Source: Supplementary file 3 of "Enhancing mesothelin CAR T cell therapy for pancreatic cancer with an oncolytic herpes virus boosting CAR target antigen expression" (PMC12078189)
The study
The authors built a herpes simplex virus carrying human MSLN (HSV-MSLN) and test it together with mouse T cells carrying a CAR against human MSLN, on mouse pancreatic cancer cells in culture and in tumours in mice.

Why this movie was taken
It is one condition of a time-lapse co-culture series comparing cancer cells with or without virus and with or without T cells. Here KPC mouse pancreatic cancer cells expressing RFP (red) were not infected, and MSLN-CAR T cells were added at a 1:1 ratio. Red marks the cancer cells; total red area was the readout. The T cells have no separate colour in the frames shown; the grey background is a transmitted-light image. Single panel, 20X objective, 37 °C, one image per hour for 36 h. The printed clock runs from 00:00 to 00:36, read here as days:hours. Scale bar 100 µm.

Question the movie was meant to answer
How does the area covered by red cancer cells change over time when uninfected cells are cultured with MSLN-CAR T cells?

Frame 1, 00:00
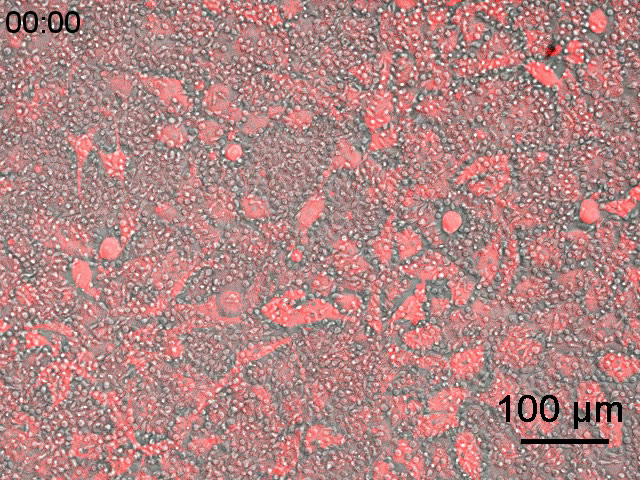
KPC pancreatic cancer cells form a nearly confluent adherent layer beneath a dense blanket of much smaller cells, about 7–8 µm across and mostly rounded, which by size and shape are the added T cells. A CAR T cell normally kills by binding its antigen on a target, forming a synapse and releasing perforin and granzymes, so the target rounds up, becomes leaky and loses its cytosolic RFP. Here the CAR recognises human MSLN, which the virus was built to deliver. These mouse cells are uninfected and so probably offer the CAR little or no antigen, making this a test of how much T cells alone harm the tumour layer. RFP area reports cancer cell number and spreading together, so retraction would lower it as well as death.

At the start, the cancer cells look largely intact: most are flat, polygonal or elongated and keep their RFP, at levels that differ between cells. A few are smooth, rounded and still strongly RFP-positive, perhaps in mitosis or loosely attached; one frame cannot exclude early injury. T cells lie over and between nearly all of them and look more numerous than the nominal 1:1 ratio suggests. Contact is therefore not limiting, but contact alone does not show recognition.

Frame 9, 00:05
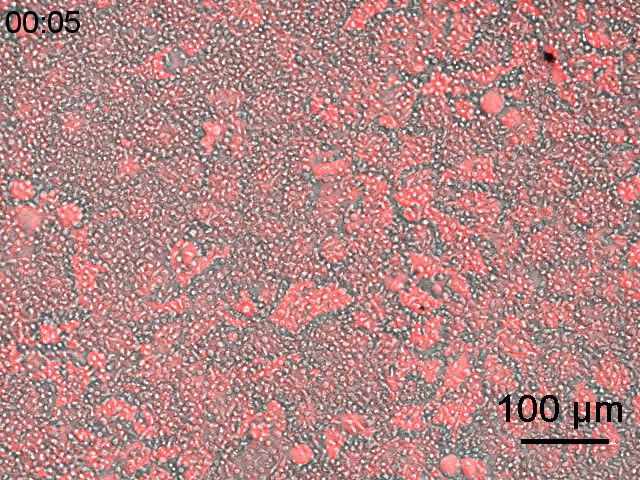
The cancer layer survives its first five hours under the T cells and keeps dividing, with no clear wave of killing: RFP above a fixed threshold covers about a quarter of the field throughout, neither rising nor falling. Rounded KPC cells come and go within an hour or two. The clearest division is right of centre toward the lower edge, where a spindle-shaped cell at 00:02 is replaced at 00:03 by two equal, touching round cells that have flattened again by 00:04. In the upper right, a large smooth round cell at 00:03 is replaced at 00:04 by two smaller, touching, RFP-positive cells, as expected for a cell that rounds up for mitosis and splits. Mitosis therefore looks the better explanation for many of the smooth round cells noted at the start, though hourly images cannot exclude an occasional injured one.

The broad flat cell near the centre changes outline but stays spread and RFP-positive throughout, despite T cells lying on it. In other systems, CAR T cells can kill antigen-bearing targets within minutes to hours of contact, so its survival fits poor recognition, probably because human MSLN is absent. The T cells still form a dense blanket whose cover breaks up the visible RFP, so patchier signal need not mean fewer cancer cells.

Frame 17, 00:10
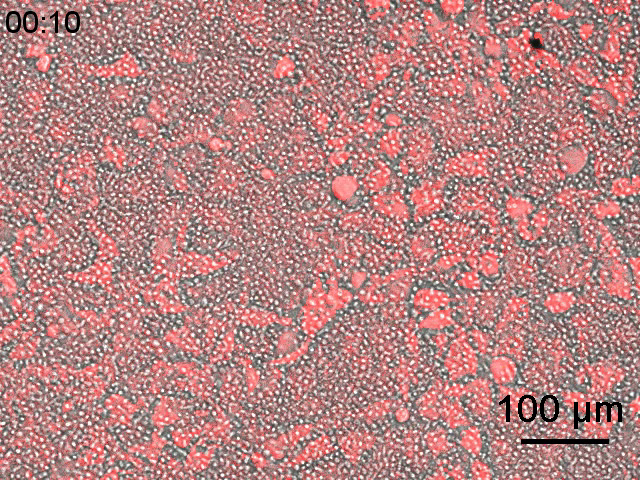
The cancer layer not only holds at ten hours but has begun to expand: RFP cover, flat until about 00:07, climbs from about 25% to 30% of the field by 00:10. Spreading, growth and RFP accumulation could all contribute, and the T cells' changing optical contrast may add a little. The broad cell near the centre narrows and by 00:10 draws out toward the lower left, still RFP-positive, so it is probably migrating or partly retracting. Large smooth round cells appear in new places and usually last only one or two hourly images, as mitosis would predict. A few are dim and blurred, perhaps loosely attached or dying above the layer, so a low level of death is possible.

The T cells become rounder on average: clearly elongated ones fall from about 40% at 00:05 to about a third by 00:10, with both shapes present throughout. They may have become less motile, although their contrast rises at the same time and a focus change could contribute. They stay evenly spaced and form no obvious clusters, whereas strongly antigen-stimulated T cells often clump and enlarge in other cultures. This fits weak or absent CAR triggering, but does not measure it.

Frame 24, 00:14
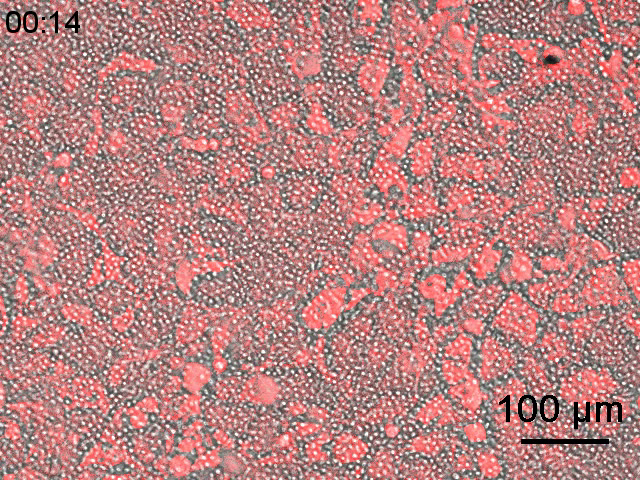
The cancer layer is expanding: by 14 hours RFP cover has risen from about 30% to 38% of the field, and more KPC cells, especially in the right half, are broad and polygonal with strong RFP, where many were smaller or dimmer at 00:10. Growth, respreading after division and RFP accumulation could all contribute, though a focus change may also sharpen the signal. A larger RFP area would therefore not simply mean more cells.

Rounding remains transient and scattered. The large smooth cells near the centre and lower right at 00:10 are no longer there an hour later, while others round up at lower left by 00:14, which still suits mitosis better than spreading damage. The broad central cell persists, now shorter and more compact. A few round bodies with little RFP, including one against a bright cell right of centre, could be dying cells or vacuoles, so some background death remains possible.

The T cells stay mostly round and unclustered over the tumour layer, again consistent with little CAR triggering.

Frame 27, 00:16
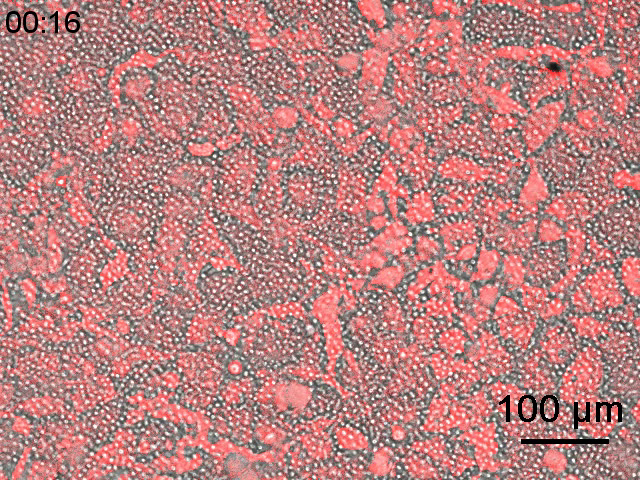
The cancer layer is still gaining ground as it respreads and migrates under the T cells, its RFP cover rising from about 38% to 42% of the field over these two hours. The broad central cell shows this best: compact at 00:14, it sends out a process by 00:15 and is stretched to roughly 100 µm by 00:16, keeping strong RFP. That suits migration by an intact cell better than collapse.

Right of centre, the bright cell flanked by a low-RFP body gives way to a smooth rounded cell at 00:15, then to several flat RFP-positive cells, possibly daughters or neighbours moving in. The low-RFP body is no longer distinct, so it did not mark the start of local loss. Another cell rounds up at left at 00:15 and is gone by 00:16, again as mitosis predicts.

At lower centre a large smooth cell keeps changing outline, round at 00:14, partly flattened beside a textured, spread portion at 00:15 and swollen again at 00:16, so it looks like a shape-changing cell rather than a fixed corpse. A small ring-like body nearby stays round, which is long for simple mitosis, so detachment or isolated death is possible there. The T cells remain unclustered, giving no new sign of strong CAR triggering.

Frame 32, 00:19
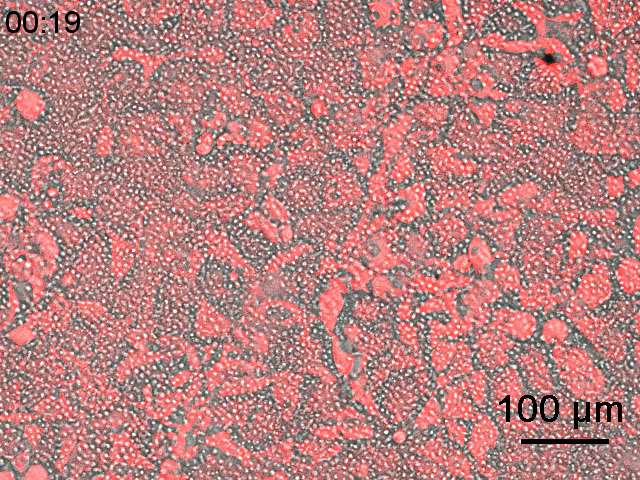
The tumour layer keeps expanding to 19 hours, with RFP cover rising more slowly from about 42% to 45% of the field as cells reshape under the T cells. At upper left, the curved cell seen at 00:16 straightens by 00:17 and becomes a long, branched cell, as expected of a living, migrating cell.

The stretched central cell resolves into two RFP-positive bodies by 00:17, clearly apart at 00:18 and elongated again at 00:19. It may have divided, but without a clear rounded stage it may instead have been two cells aligned end to end, so my single-cell reading at 00:16 is uncertain. A pale flap with little RFP beside the lower one at 00:19 could be a thin lamella, a vacuole or early damage.

At lower centre, the large smooth body gives way by 00:17 to flat, RFP-positive cover in the same place, so it probably respread rather than died. The ring-like body is lost from its place, with detachment or death possible, and another small round RFP-positive body to its right persists through 00:19, long for mitosis. Dim round bodies appear elsewhere, suggesting sporadic loss, but no cleared zone spreads and the T cells still form no obvious clusters.

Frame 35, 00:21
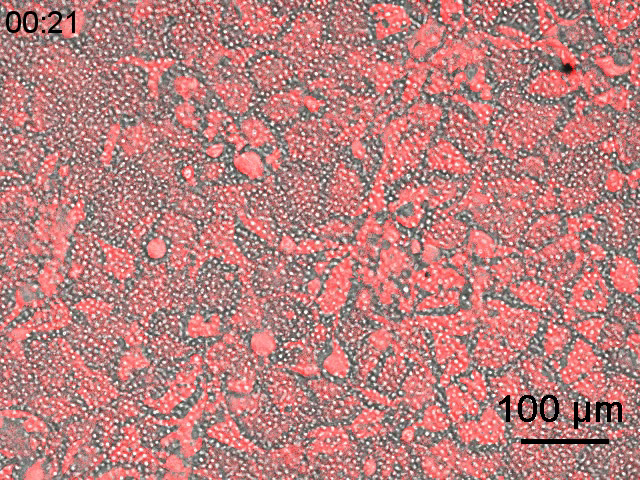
The cancer layer still gains cover as it turns over, from about 45% to 48% of the field by 21 hours, and the doubtful central cell now looks viable. The pale flap beside the lower of the two central cells is gone by 00:20, leaving a smooth RFP-positive spindle that shortens into a teardrop with a thin tail by 00:21. The flap was therefore more likely a short-lived lamella or fold than lasting damage. Retraction during migration or early rounding for division could explain the new shape.

Most rounding stays brief and scattered. The two smooth round cells at right give way to flat cells by 00:21, while several cells round up in the left half at 00:20, at least one still round an hour later. Mitosis remains the best reading. The upper left-centre is different: small, irregular RFP-positive bodies gather there between 00:19 and 00:21, which could be fragments or blebs of an injured cell, or several small cells overlapping. Right of centre, small round RFP-positive bodies also appear among crowded cells at 00:21, with the same alternatives.

The T cells remain round and unclustered, again consistent with little CAR triggering.

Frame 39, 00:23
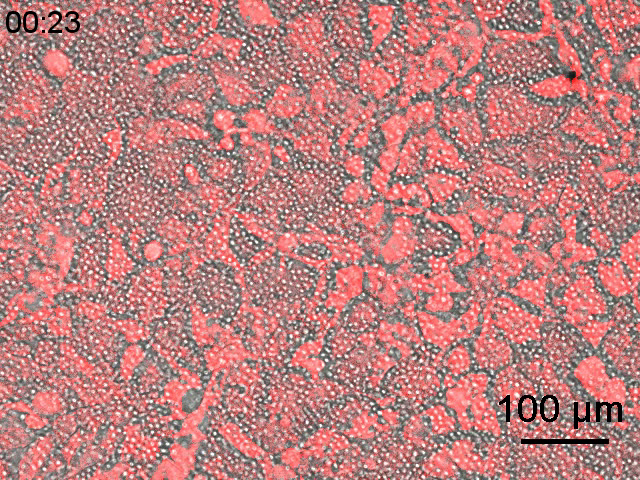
The cancer layer is still dividing and rearranging at 23 hours, without spreading loss under the T cells, though its RFP cover pauses near 48% of the field. At lower right, a cell that is round at 00:22 becomes an elongated, slightly bilobed body by 00:23, which suits late division, though respreading is possible. In the upper left-centre, some of the small bodies seen at 00:21 have become smooth and round by 00:22, and by 00:23 some sit beside thin RFP-positive processes. They may be daughters reattaching, but blebbing is not excluded.

Right of centre, the small round bodies at 00:21 give way to broad, smooth RFP-positive cells, weakening the suggestion of fragments from a dying cell. The teardrop cell is probably the smooth, blocky cell just beside its old place at 00:22, which becomes forked at 00:23, so it appears to have respread and moved on with its RFP intact.

One round cell at left persists through 00:23 and shrinks slightly, long enough to raise the chance of arrest or death. A new low-RFP body at lower left could be a vacuole or dying cell. These events stay isolated and the T cells remain unclustered, so there is still no sign of strong CAR triggering.

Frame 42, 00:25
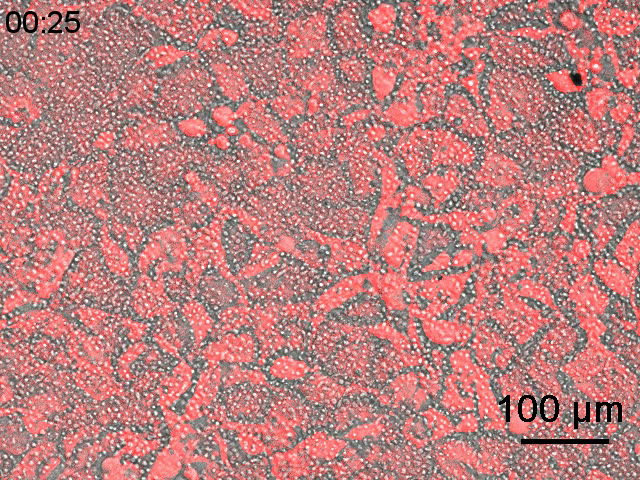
The cancer layer stays continuous at 25 hours, and most of the isolated suspects from 00:23 resolve without leaving a gap. At lower right, the bilobed cell flattens into a broad RFP-positive sheet by 00:24. It was therefore viable and respreading, though I cannot pick out two daughters. At left, the persistent round cell remains at 00:24 but is gone by 00:25, with a broad cell in its place, so respreading or detachment are both possible. The low-RFP body at lower left also disappears by 00:24. A new large, smooth round cell appears at the right edge at 00:25, as entry into mitosis would predict.

The exception is the upper left-centre cluster, where several small round RFP-positive bodies persist. Three hours is long for daughters to stay unspread, so blebbing or local death now looks more likely.

The T cells look finer and less evenly round at 00:25, but a focus change could explain this; they still form no obvious clusters.

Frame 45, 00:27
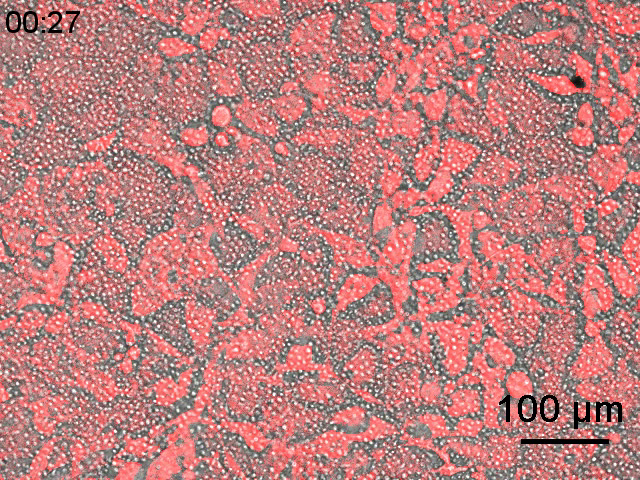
The cancer layer still divides and respreads at 27 hours without widening gaps, so contact with T cells is still not clearing it. RFP cover no longer climbs, holding at about half the field. At the right edge, the large round cell seen at 00:25 gives way by 00:26 to a broad RFP-positive cell with a smooth body alongside. By 00:27 two smooth bodies lie just above the broad cell. They could be daughters or neighbours, so division is plausible but not traced. Right of centre, a cell rounds up at 00:26 and a long, spread cell lies there an hour later, so this rounding was probably reversible.

The upper left-centre cluster differs: its bodies stay round and unspread about five hours after they rounded up, one now ring-like. Local injury or detachment has become more likely, although retained RFP argues against full membrane rupture. A round cell at upper right also dims by 00:27, possibly dying or lifting out of focus.

The T cells look round again, so their finer appearance at 00:25 was transient, and they remain unclustered.

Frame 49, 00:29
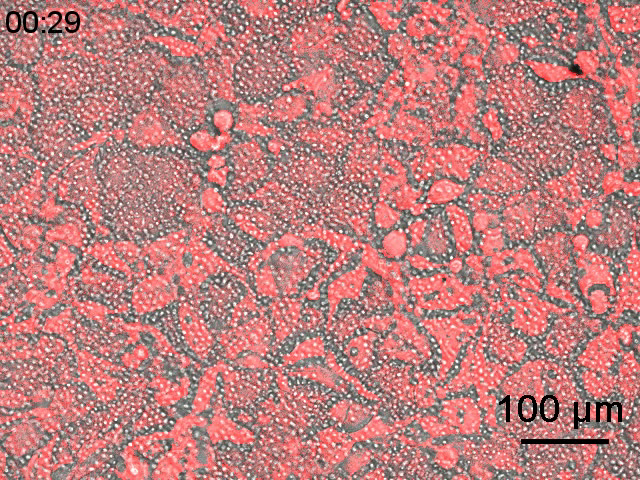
The cancer layer keeps rounding and respreading at 29 hours, and local injury remains confined to small spots. The two smooth bodies at the right edge at 00:27 are gone by 00:28, with flat, dimmer RFP-positive cover in their place, so respreading is likely, though detachment is possible. Right of centre, a smooth, plump cell at 00:28 flattens into a spindle by 00:29, while a large neighbour has newly rounded up, probably for mitosis. At right, a broad RFP-positive cell cups a smooth, rounded RFP-positive body, and the narrow crescent between them, with little RFP, widens by 00:29; one cancer cell may be entering another, or the two may simply overlap.

The upper left-centre cluster looks worse: its bodies remain round after about seven hours, and a tapered cell just below them at 00:28 gives way to a short chain of RFP-positive bodies. That suits retraction with blebbing or fragmentation, although retained RFP means full lysis is not shown. Pale, low-RFP bodies near the centre and at lower right could be vacuoles or dying cells.

The T cells still form no clusters around these spots, so nothing ties the damage to CAR recognition.

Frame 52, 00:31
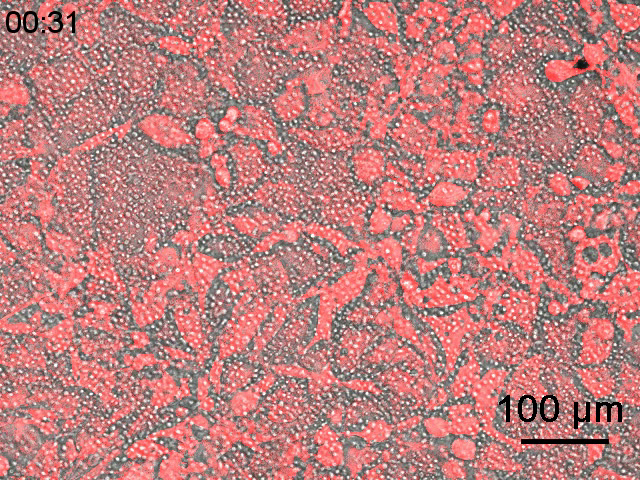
The cancer layer stays continuous and RFP-positive at 31 hours, and its most striking change is inside one living cell. At right, a spread cell that held a crescent-shaped, RFP-free space at 00:29 gains a round one about 20 µm across by 00:30, and at 00:31 shows two side by side, each close to that size. The cell stays broad with strong RFP around sharp-edged spaces, which argues against lysis. Macropinosomes take up micrometre-sized droplets (PMC6304743), so single spaces this large would be unusual for them. The smooth RFP-positive body under the crescent suggests instead one cancer cell entering another, as in entosis, where the inner cell lies in a large vacuole (PMC10907354). Stress vacuoles or openings through a thin cell are also possible, and small T-cell-like bodies show within the spaces.

Right of centre, the large round cell at 00:29 is replaced by less rounded RFP-positive cells by 00:30, as after mitosis, though no daughters are traced. At upper left, a thin process straightens and extends as an intact cell reaches out.

The upper left-centre bodies rearrange but remain unspread after about nine hours, so injury there still looks likely. The damage has not spread, and the T cells remain unclustered.

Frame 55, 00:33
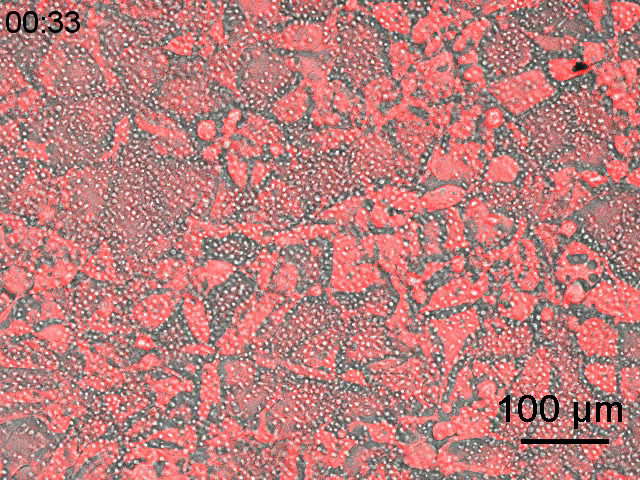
The tumour layer stays continuous at 33 hours, and the cell with large internal spaces keeps remodelling without losing its RFP. Its two round spaces at 00:31 become one wide opening with smaller spaces beneath by 00:32, then several irregular ones by 00:33. A smooth rounded RFP-positive body edged by a crescent lies at its lower margin at 00:33, which keeps cell-in-cell entry possible. The changed outlines and T-cell-like texture within the gaps, however, make openings through a thin cell at least as likely.

Above and left of it, a flat polygonal cell contracts into a smooth rounded one by 00:33, probably entering mitosis. At upper left, the long process shortens, showing that such extensions are reversible. Near the centre, a narrow branched cell gives way to a broad, spread one.

In the upper left-centre cluster, some bodies remain round after about 11 hours, but spindle-shaped cells replace the chain below them. That weakens my reading of fragmentation there; local injury remains possible. The T cells stay unclustered.

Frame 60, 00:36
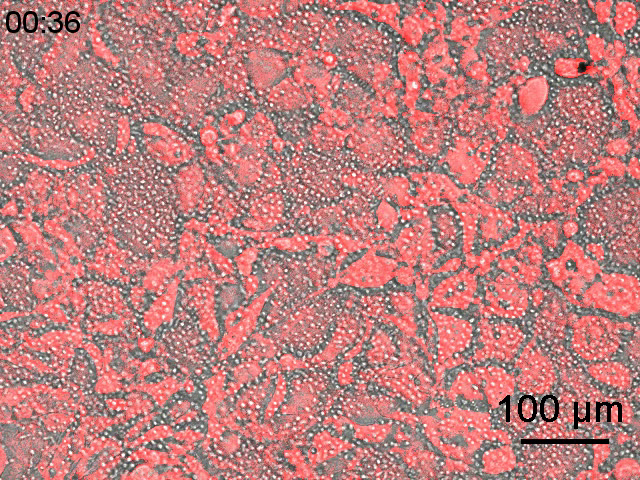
The uninfected cancer layer ends the movie at 36 hours continuous and RFP-positive, its cover holding at just over half the field, so CAR T contact has not cleared it. The cell with internal spaces stays broad as its gaps reduce to one small round hole, so it was remodelling rather than lysing; closing openings or shrinking vacuoles both fit. Just above and left of it, the cell rounded at 00:33 flattens over the next two hours without traceable daughters, so division there remains unproven.

At upper right, a flat quadrilateral cell gives way to a large smooth oval by 00:34, fully round at 00:35 and narrower with pointed ends at 00:36. At about 45 µm across when round, it is well above the 25–30 µm of typical round cells earlier, so it may be an unusually large, perhaps polyploid, cell. Mitotic rounding is plausible, but no split is seen, and detachment remains possible.

In the upper left-centre cluster, at least one ring-like body persists, but a broad cell now lies beside it, so any injury stayed local. The T cells remain unclustered. Persistence fits poor CAR recognition, probably for lack of human MSLN, though only the comparison conditions can test that.

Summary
MSLN-CAR T cells should kill when their receptor binds human MSLN, forming synapses that deliver perforin and granzymes. These uninfected mouse KPC cells were not given that antigen by the virus, so they probably triggered the CAR poorly. At 00:00 the KPC layer was already nearly confluent under dense T cells, and it stayed continuous to 00:36 with no spreading wave of loss. Cancer cells stretched, retracted and rounded briefly throughout. Two rounding cells gave touching pairs between 00:02 and 00:04, one pair then flattening, as expected for mitosis, but most other divisions were not traced. RFP cover stayed flat until about 00:07, climbed steadily to about 00:25 and then nearly levelled off. T cells became somewhat rounder between 00:05 and 00:10, stayed evenly spread and never visibly clustered. Suspected injury was isolated, chiefly in the upper left-centre cluster, which formed from 00:19 to 00:22 and had broad cells alongside by 00:36.

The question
The area covered by RFP-positive cancer cells roughly doubles over 36 hours, with no sustained decline. At one fixed threshold it covers 24% of the field at 00:00, 25% at 00:05, 30% at 00:10, 38% at 00:14, 45% at 00:19, 51% at 00:25 and 53% at 00:36. The percentages depend on the threshold, but the direction does not: a looser one gives 52% rising to 74%, a stricter one 9% rising to 34%. Cells also keep brightening after the area levels off. Division, spreading and RFP accumulation could all contribute, so area is not cell number, and T cell cover may hide some RFP early on. In a companion movie without T cells, cover also rises (33% to 51%). In another with dense T cells, probably the HSV-MSLN condition, the cancer cells round up, clump with T cells and fall from 18% to 9%. Display settings differ between movies, so only the directions compare. Together they indicate that CAR T cells did little to restrain uninfected cells, probably for lack of human MSLN; antigen was not measured here.

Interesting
First, clearly elongated T cells fell from about 40% at 00:05 to about a third by 00:10, whereas they remain commoner in the companion movie where cancer cells are lost. They may have stopped migrating, lacked stimulation or lost fitness. The shape change is modest and accompanies a rise in optical contrast, so confidence is moderate, and low for the cause. Faster imaging with a T cell label, a viability dye, and CD69 and calcium measurements, with antigen-positive targets as control, would test this.

Second, one KPC cell at right cupped a smooth RFP-positive body under a crescent from about 00:26, then held RFP-free spaces about 20 µm across from 00:30 that reduced to a small hole by 00:36. This could be one cell entering another (entosis), large vacuoles or openings through a thin cell; the spaces look too large for ordinary macropinosomes. Confidence is low. A membrane dye, a second cancer cell colour and confocal sections would separate these.

Third, broad dim patches, one about 100 µm across at upper left at 00:29, sit beside bright cells. That patch holds RFP well above the level in the gaps between cells, and similar broad dim cells are visible in the movie without T cells, so it is probably very flat, possibly polyploid, cells or low expressers rather than bare areas. A cell that rounds to about 45 µm at upper right at 00:35 shows that very large cells exist. Confidence is moderate. Membrane and nuclear staining would tell, and show whether a thresholded RFP area misses tumour cells.

